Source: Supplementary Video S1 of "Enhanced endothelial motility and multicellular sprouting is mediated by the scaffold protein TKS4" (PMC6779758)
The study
The authors silence Tks4, a scaffold protein known mainly from transformed cells as an organiser of the cytoskeleton in lamellipodia and podosomes, in primary human endothelial cells. They use time-lapse microscopy and cell tracking to examine movement on flat surfaces and inside 3D gels, and the growth of multicellular sprouts.

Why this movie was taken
It belongs to the 2D motility assay. Human umbilical vein endothelial cells (HUVEC) were seeded on plastic coated with fibronectin, a setting in which movement needs cytoskeletal remodelling but not cleavage of matrix. Two parallel cultures are shown side by side: left, cells transfected with control siRNA (label "control-si"); right, cells transfected with Tks4-specific siRNA ("Tks4-si"). Cells were used at least 48 h after transfection. Phase contrast, 10x objective, no fluorescent marker. Methods give one image every 10 min; the printed clock runs from 0 h to 24 h. Scale bar 100 µm.

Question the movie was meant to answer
How do endothelial cells move on a flat fibronectin-coated surface over 24 h, and does silencing Tks4 affect that movement?

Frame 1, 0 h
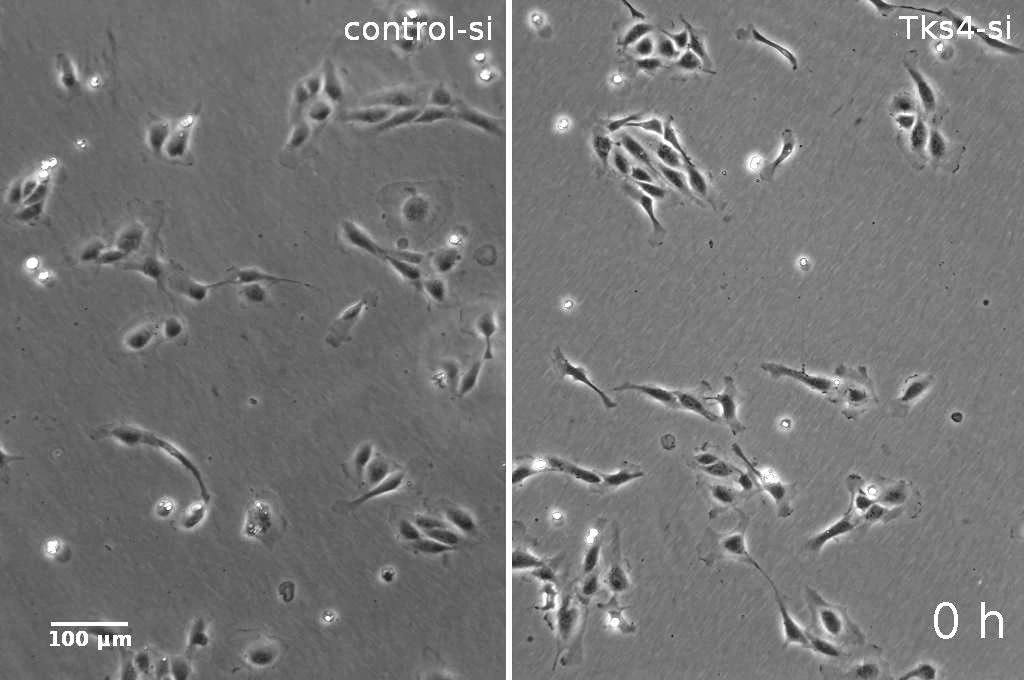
Endothelial cells crawl on fibronectin by gripping it through integrins, pushing out a flat lamellipodium by branched actin assembly, and pulling in the rear with actomyosin; where they touch, VE-cadherin junctions can couple neighbours so that they move together. Tks4 is a scaffold that, in transformed cells, binds membrane phosphoinositides and organises actin in lamellipodia and podosomes, where it also supports matrix degradation. Crawling on this flat coating requires no matrix cleavage, so the assay asks whether primary HUVEC need Tks4 for the cytoskeletal side of movement alone.

At 0 h both cultures are already attached, spread and sparse, with plenty of free substrate. Cells sit singly, in short chains and in compact islands, and contact is probably junctional, though phase contrast cannot show cadherin. Tks4-silenced cells can evidently adhere and polarise: several are spindle-shaped with fan-like ends, and one stays linked to a neighbour by a long, thin process, perhaps an unretracted tail. Control cells show similar elongated and spread forms. Round, bright cells in both cultures are loosely attached, dying or dividing.

Thin lamellae look crisper in the silenced culture, but the two fields differ in phase contrast, so I would not compare protrusion size. Speed and persistence cannot be judged yet.

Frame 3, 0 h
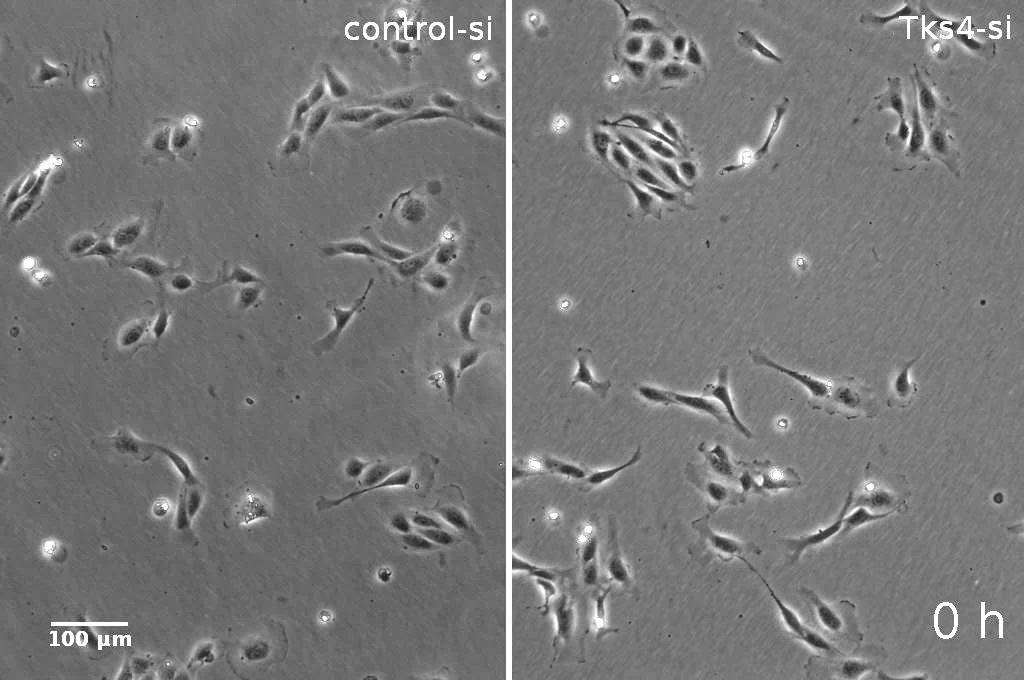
Cells in both cultures are remodelling quickly, and most are changing shape more than position. At one image per 10 min this is about 20 min, which is why the clock still reads 0 h.

A lone Tks4-silenced spindle cell thins one end into a tail, pulls it in and becomes three-pointed, with small fans facing different ways. This probably reflects actomyosin retraction followed by competition between new fronts. At the edge of the large silenced island, a cell reaches out a narrow process, then withdraws it and spreads a ragged margin while staying with its neighbours; junctional coupling could hold it there. The long tether between two silenced cells persists.

Control cells do the same: one retracts a long thin process, one spindle lengthens, and a rounded cell flattens against its elongated neighbour. Basic protrusion and retraction therefore do not visibly fail after Tks4 silencing, although residual Tks4 is possible. Most round, bright bodies barely move, favouring dead or loosely attached cells over mitosis.

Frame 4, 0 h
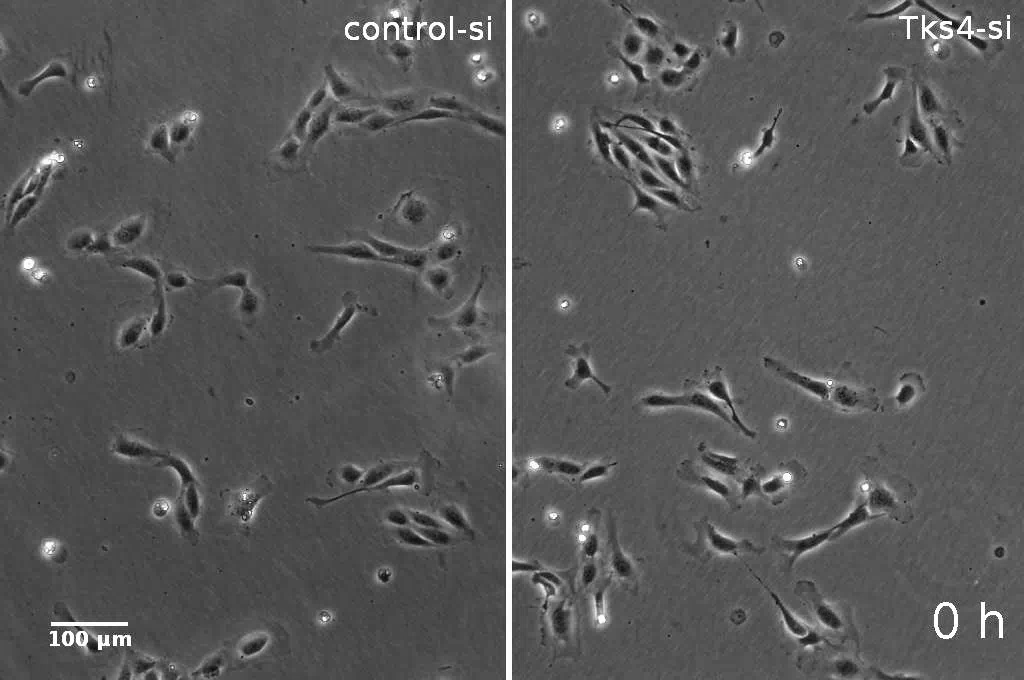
Individual cells are now settling which end leads. The three-pointed Tks4-silenced cell narrows one former fan into a thin tail, widens another and spreads a third lobe, so its fronts are still competing. Beside it, a cell in contact with a pair spreads a ragged lamella at one end while its other end thins to a tail, and the lone spindle near the upper island shortens and shifts its body by about a cell width. Rear release, probably by myosin contraction and adhesion turnover, would explain that jump.

Contacts change too. The long silenced tether now seems to have lost its far attachment, and one cell in the upper-right group pulls away from its neighbours.

Controls show the same range: a compact cell stretches into a spindle, another extends to touch a neighbour, and one flat cell near the bottom draws in its lamella. Silenced cells can thus polarise and begin to translocate, but this interval is too short to compare speed or persistence.

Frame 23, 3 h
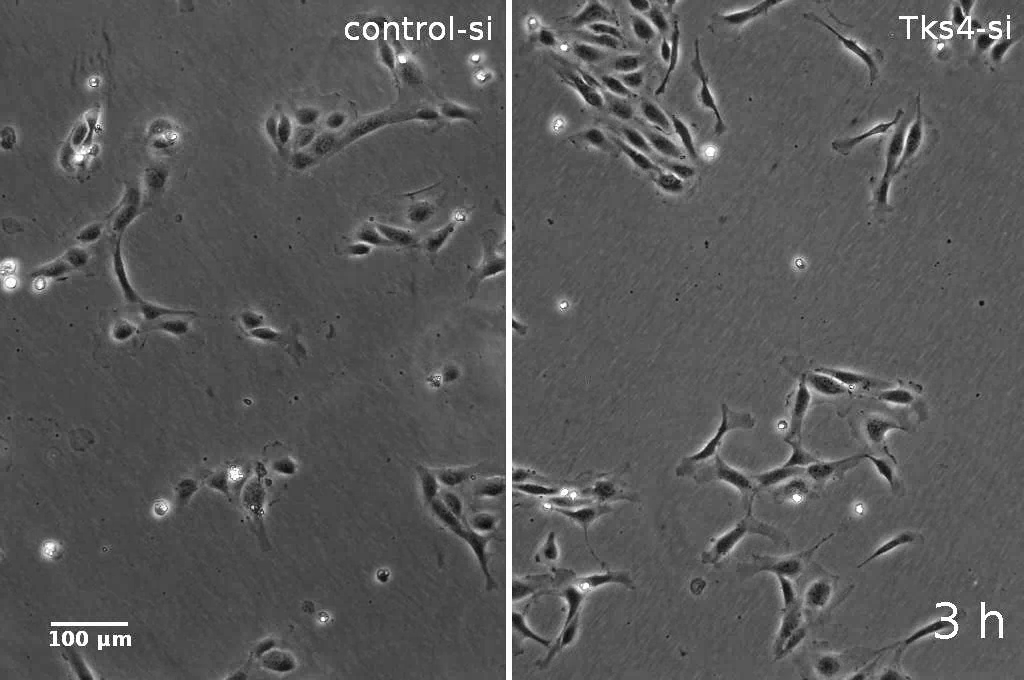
Endothelial cells in both cultures are now truly migrating, and they also divide and die as they make and remake contacts. The three-pointed Tks4-silenced cell resolves its competing fronts into a single spindle axis and crawls to the field edge, roughly 100 µm in about 3 h. Its lamellipodium and rear release therefore cooperate well enough for sustained translocation.

The silenced cells of the central pairs and clusters gather into a branched chain, spreading broad lamellae at free ends. At the top, two islands become one sheet, partly through cells entering from outside the field. Junctions probably hold these contacts under actomyosin tension.

Control cells do likewise: the lone spindle joins the end of the middle chain, but a pair later breaks away while the remainder bends into an arc, and two lower islands merge.

A control cell beside the upper chain rounds up and divides at just under 2 h, and a silenced cell in the lowest group does so at about 2.7 h. At about 2.2 h a control spindle in the lower group turns beaded and bright within 10 min and stays a bright clump, so apoptosis is likely. Neither culture shows an obvious motility defect; average speed still needs tracking.

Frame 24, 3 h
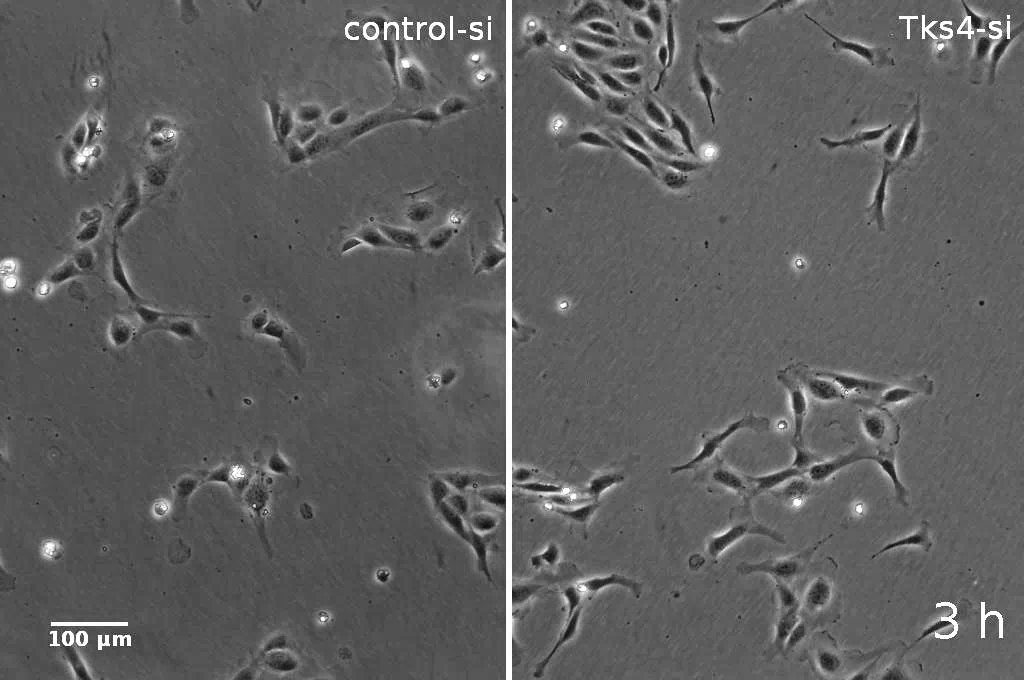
Endothelial cells are again changing shape faster than they travel, as they break old attachments and favour one front for the moment. The clearest case is the Tks4-silenced cell at the free end of the branched chain. Its broad rear lamella collapses into a thin tail while the opposite end keeps a fan, now pointing back toward the chain, and a gap opens between it and the neighbour it lay against. Probably adhesions at the losing end were released and actomyosin contraction pulled that end in; one 10-min step cannot show that the new polarity will last.

Nearby, a silenced cell withdraws most of a long, thin process to a stub, and a spread cell beside it draws in its margin and becomes compact and elongated. The lone spindle in open space opens a fan at one end and tapers at the other, so front–rear polarity forms without neighbours.

Control cells remodel too: one at the end of a small cluster spreads a lamella, while the arc-shaped chain largely holds. Silenced cells thus still protrude, retract and repolarise, but this short step cannot rank migration speed.

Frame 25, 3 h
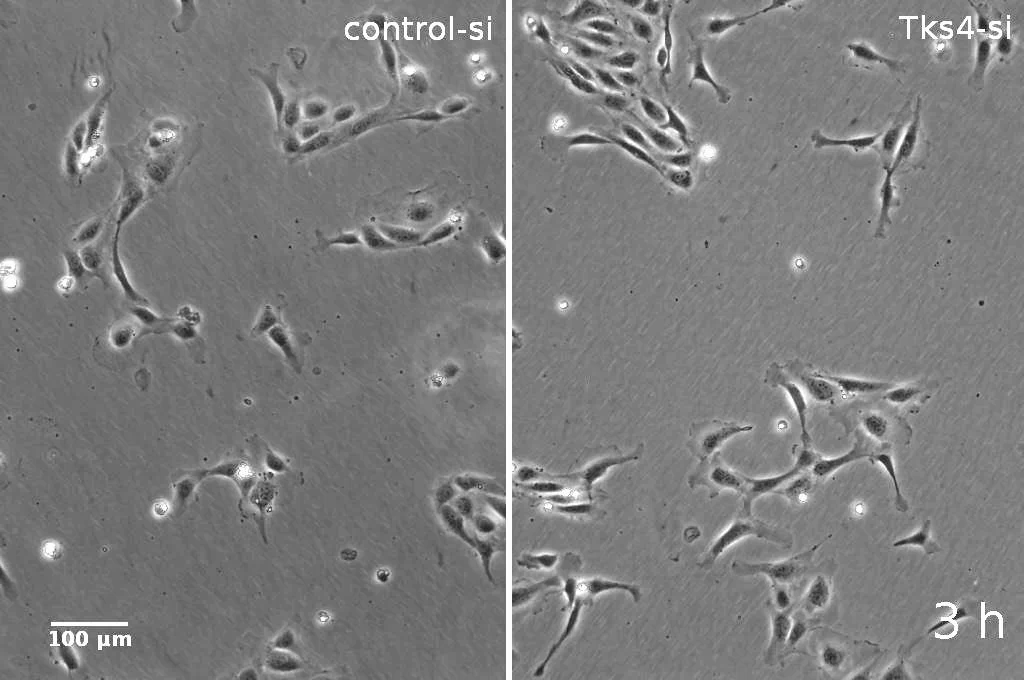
Endothelial cells in both cultures are still reassigning fronts and rears. The clearest reversal is in the silenced cell beside the branched chain: its fan has narrowed to a taper, while a broad lamella opens at its former tail, so the polarity it gained 10 min earlier was only provisional. Local Rac-driven actin assembly probably restarted at the old rear.

Other silenced cells hold their axis: one below the chain widens its thin leading process into a lamella, and an isolated cell near the top pulls in its long tail and becomes compact, as expected from rear adhesion release under myosin tension.

Control cells also advance. One at the cluster edge spreads a fan some 40 µm outward, and in the isolated pair a cell body moves into the lamella already laid down ahead of it. The arc keeps its links but loses a long process. Protrusion, retraction and reversal thus persist after silencing; reversals cost persistence, but one example cannot show a difference.

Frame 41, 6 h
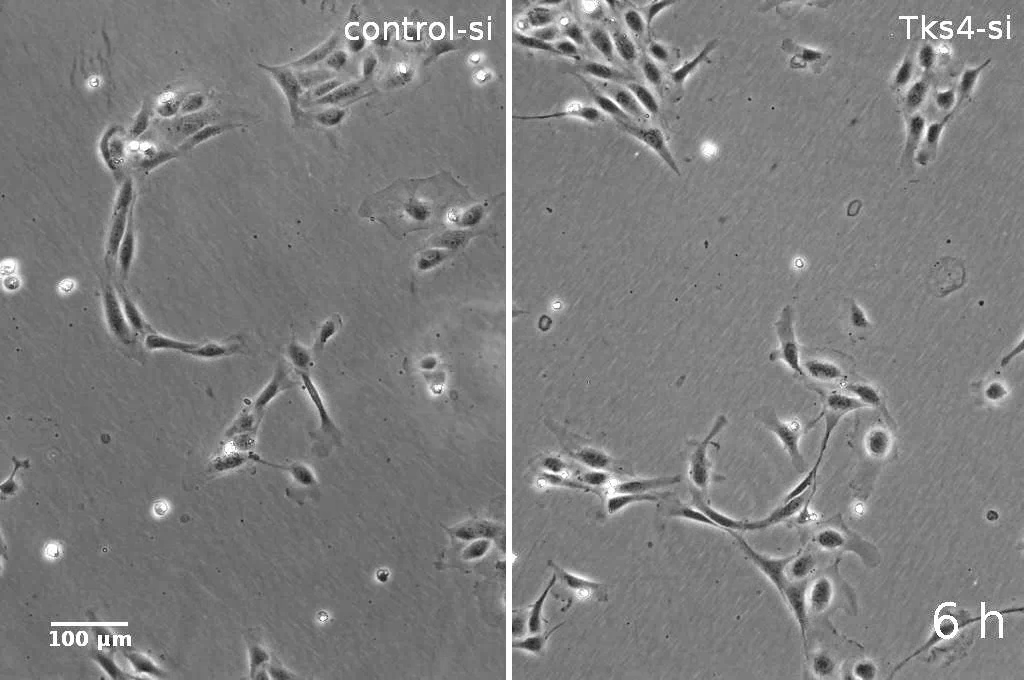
Endothelial cells in both cultures are linking separate groups into longer chains, while single cells still leave and cross open substrate. In controls, the scattered upper-left groups stretch into a nearly continuous strand of end-to-end spindles, and the isolated pair joins the middle cluster after cells from both sides reach across the gap. Junctional coupling plus contact guidance along neighbours probably drives this alignment, though tension alone could also straighten a strand.

Tks4-silenced cells do the same. The thin link at the top of the branched chain draws out and breaks, freeing that arm, while the chain and the left cluster extend toward each other until their tips nearly meet. A cell from the lower group then aligns along the chain, and two upper groups merge into one cluster. One silenced cell drops out of the upper group and crawls more than 100 µm alone, so directed migration does not require neighbours.

Silenced cells also turn over. Beside the upper island, a spindle brightens, rounds up and becomes two daughters within about 30 min, at about 5.5 h; inside that island, a cell turns bright and granular at about 4.7 h, probably dying. Silencing has not visibly blocked division, contact turnover or translocation, but population speeds still need tracking.

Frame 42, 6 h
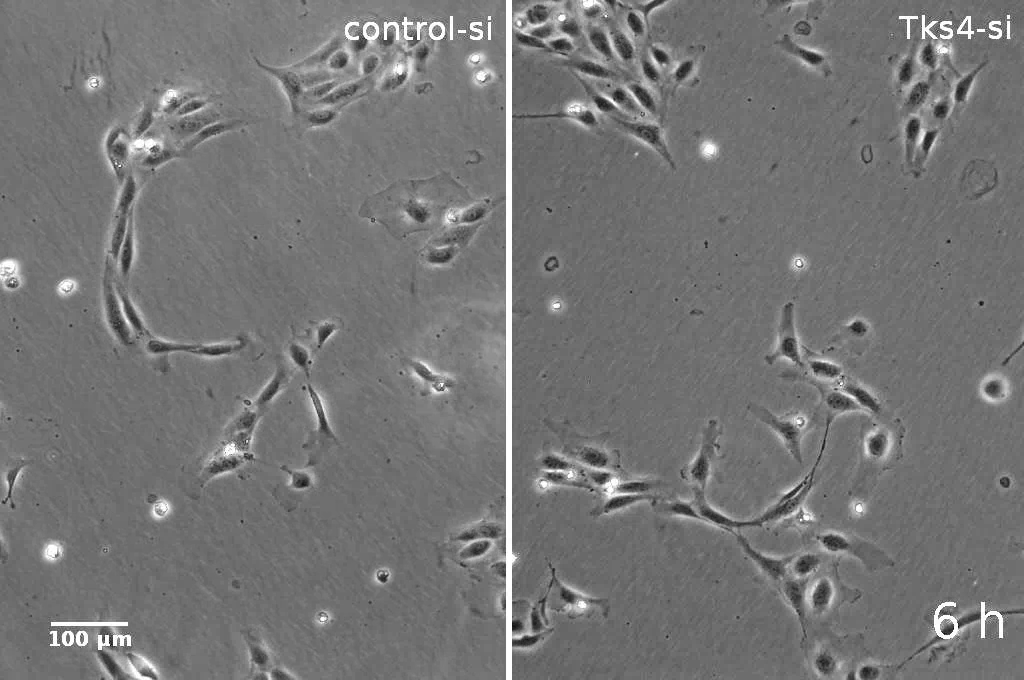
Endothelial cells are again testing and adjusting contacts, with little net travel. In the Tks4-silenced culture, the left cluster and the branched chain, whose tips had nearly met, now appear to touch: a spindle's process reaches the chain's leading cell, while the parallel process above it fades back. Whether cadherin junctions form there is not visible. The thin arm on the chain's other side stays taut, so the strand probably carries actomyosin tension.

Silenced cells also keep polarising. One beside the lower group drives its broad lamella farther outward as its body starts to follow, and a small cell above the chain becomes compact while spreading a faint veil toward its neighbours. Another, near the large upper island, draws in its ends.

Control cells show the opposite contact outcome: the cell tethered below the middle cluster retracts its thin link to a stub and separates. A compact control cell elongates into a spindle. The long strand holds. Joining and leaving therefore occur in both cultures, with no visible silencing-specific defect.

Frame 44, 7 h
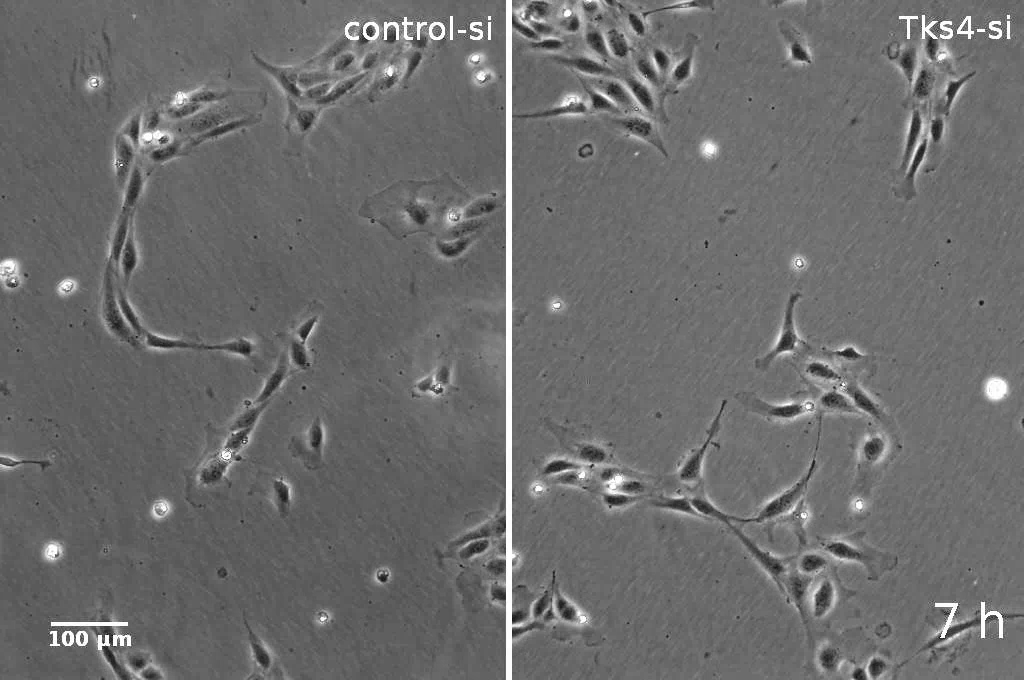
Endothelial cells in both cultures are coupling protrusion to rear release, so some join neighbours while others break free. A small, compact Tks4-silenced cell above the branched chain first throws a broad veil toward the cluster, then its body flattens and follows into contact. Nearby, a three-pointed silenced cell pulls in its lower arm, shifts toward the cluster and spreads a new lamella away from it, so polarity can be rebuilt quickly. The fan of the cell beside the chain extends, then collapses to a thin taper; probably actin assembly stalled and contraction won. The arm spanning the gap thins but holds.

In controls, the spindle hanging from the middle cluster loses its thin link and shortens into a compact cell, as expected if tension recoils it; the remaining cells form a straight strand.

An already rounded silenced cell at the field edge becomes fully phase-bright. Mitotic rounding is plausible, but so is detachment; daughters would settle it.

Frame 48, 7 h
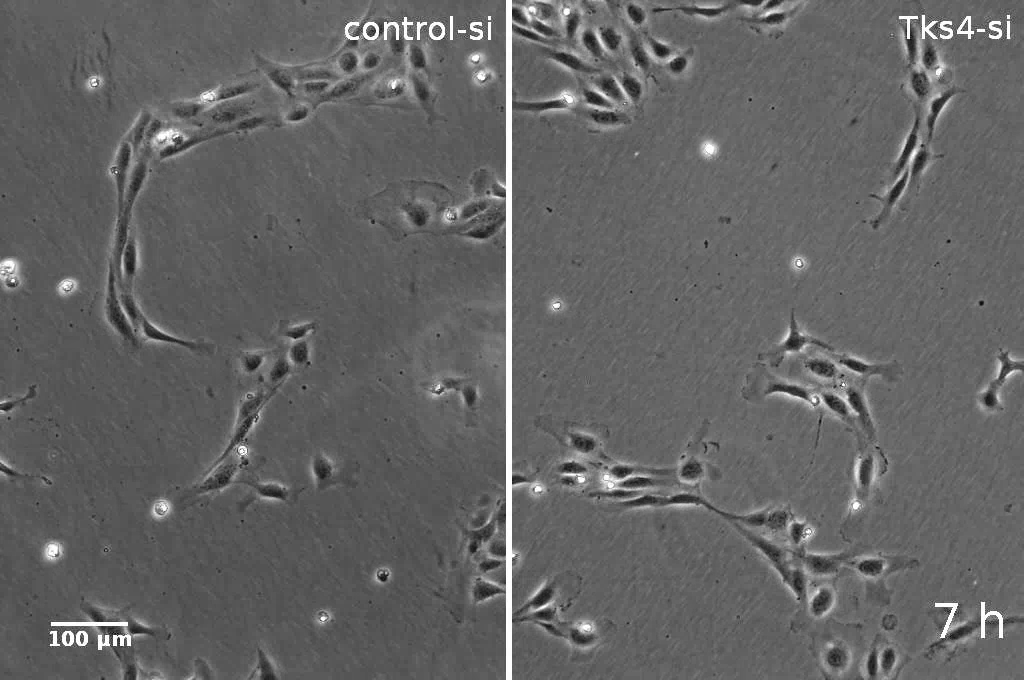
The phase-bright Tks4-silenced cell was in mitosis: it divides into two small daughters that flatten onto the fibronectin within about 20 min and stay joined by a narrow bridge, probably the midbody. This settles the earlier doubt about detachment. This cell could therefore round up, divide and respread despite silencing.

The silenced arm that had held across the gap snaps early. Its cell recoils into the chain within about 10 min and stays compact, while the cluster keeps a slender strand that slowly fades, perhaps a retraction fibre. Such sudden recoil supports actomyosin tension in the arm. Nearby, a silenced cell draws in its long process and spreads a ruffled lamella, and the cluster's edge cells open new fans.

Controls also exchange partners: the upper strand and the upper cluster become continuous, while the strand's lower end cell abruptly releases its tail and joins the middle cluster, which also gains a lone cell below. Neither culture visibly lacks contact turnover.

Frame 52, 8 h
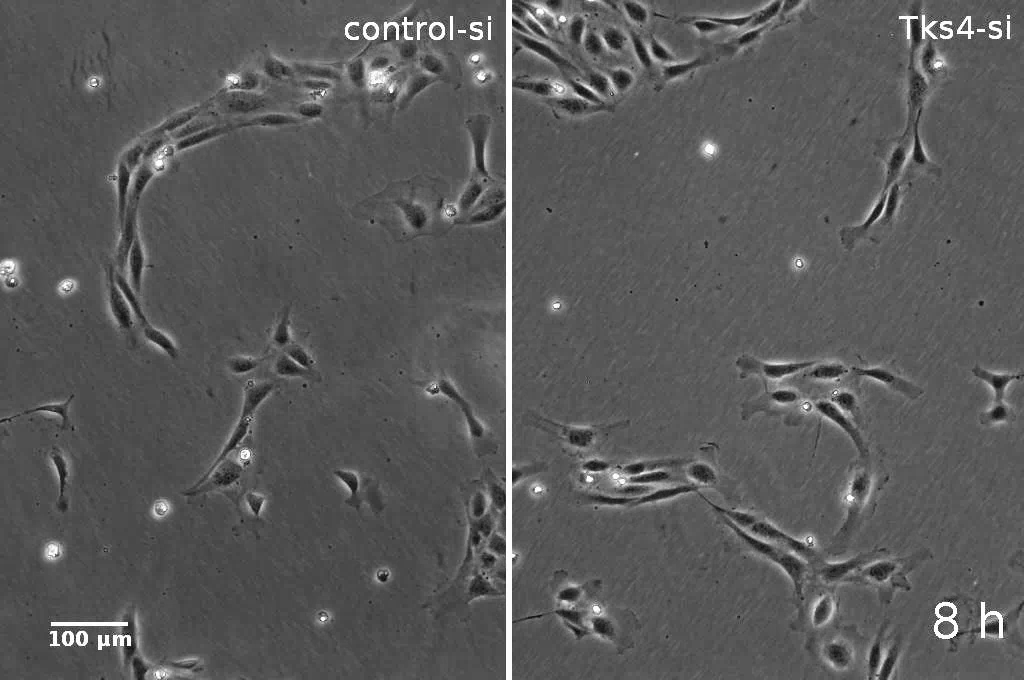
Endothelial cells in both cultures keep swapping fronts, and controls appear to lose another cell to death. In the upper control strand, one spindle becomes granular and beaded, then within about 10 min collapses into bright clumps and leaves a gap. Apoptosis fits better than mitotic rounding, which would give a smooth sphere.

At the strand's lower end, a control cell draws in the long process it had aimed at the middle cluster and becomes compact. A control cell at the right-hand group instead drives a broad front some 70 µm into open space in about 40 min, probably by steady actin assembly.

Tks4-silenced cells reorganise just as readily. The cluster's three-pointed cell pulls in its spike and elongates along its neighbours into a row, while the cell below the cluster extends a lamella toward the chain. The right-hand strand advances behind a fan, and the new daughters remain paired as one spreads opposing lamellae. No silencing-specific defect is evident.

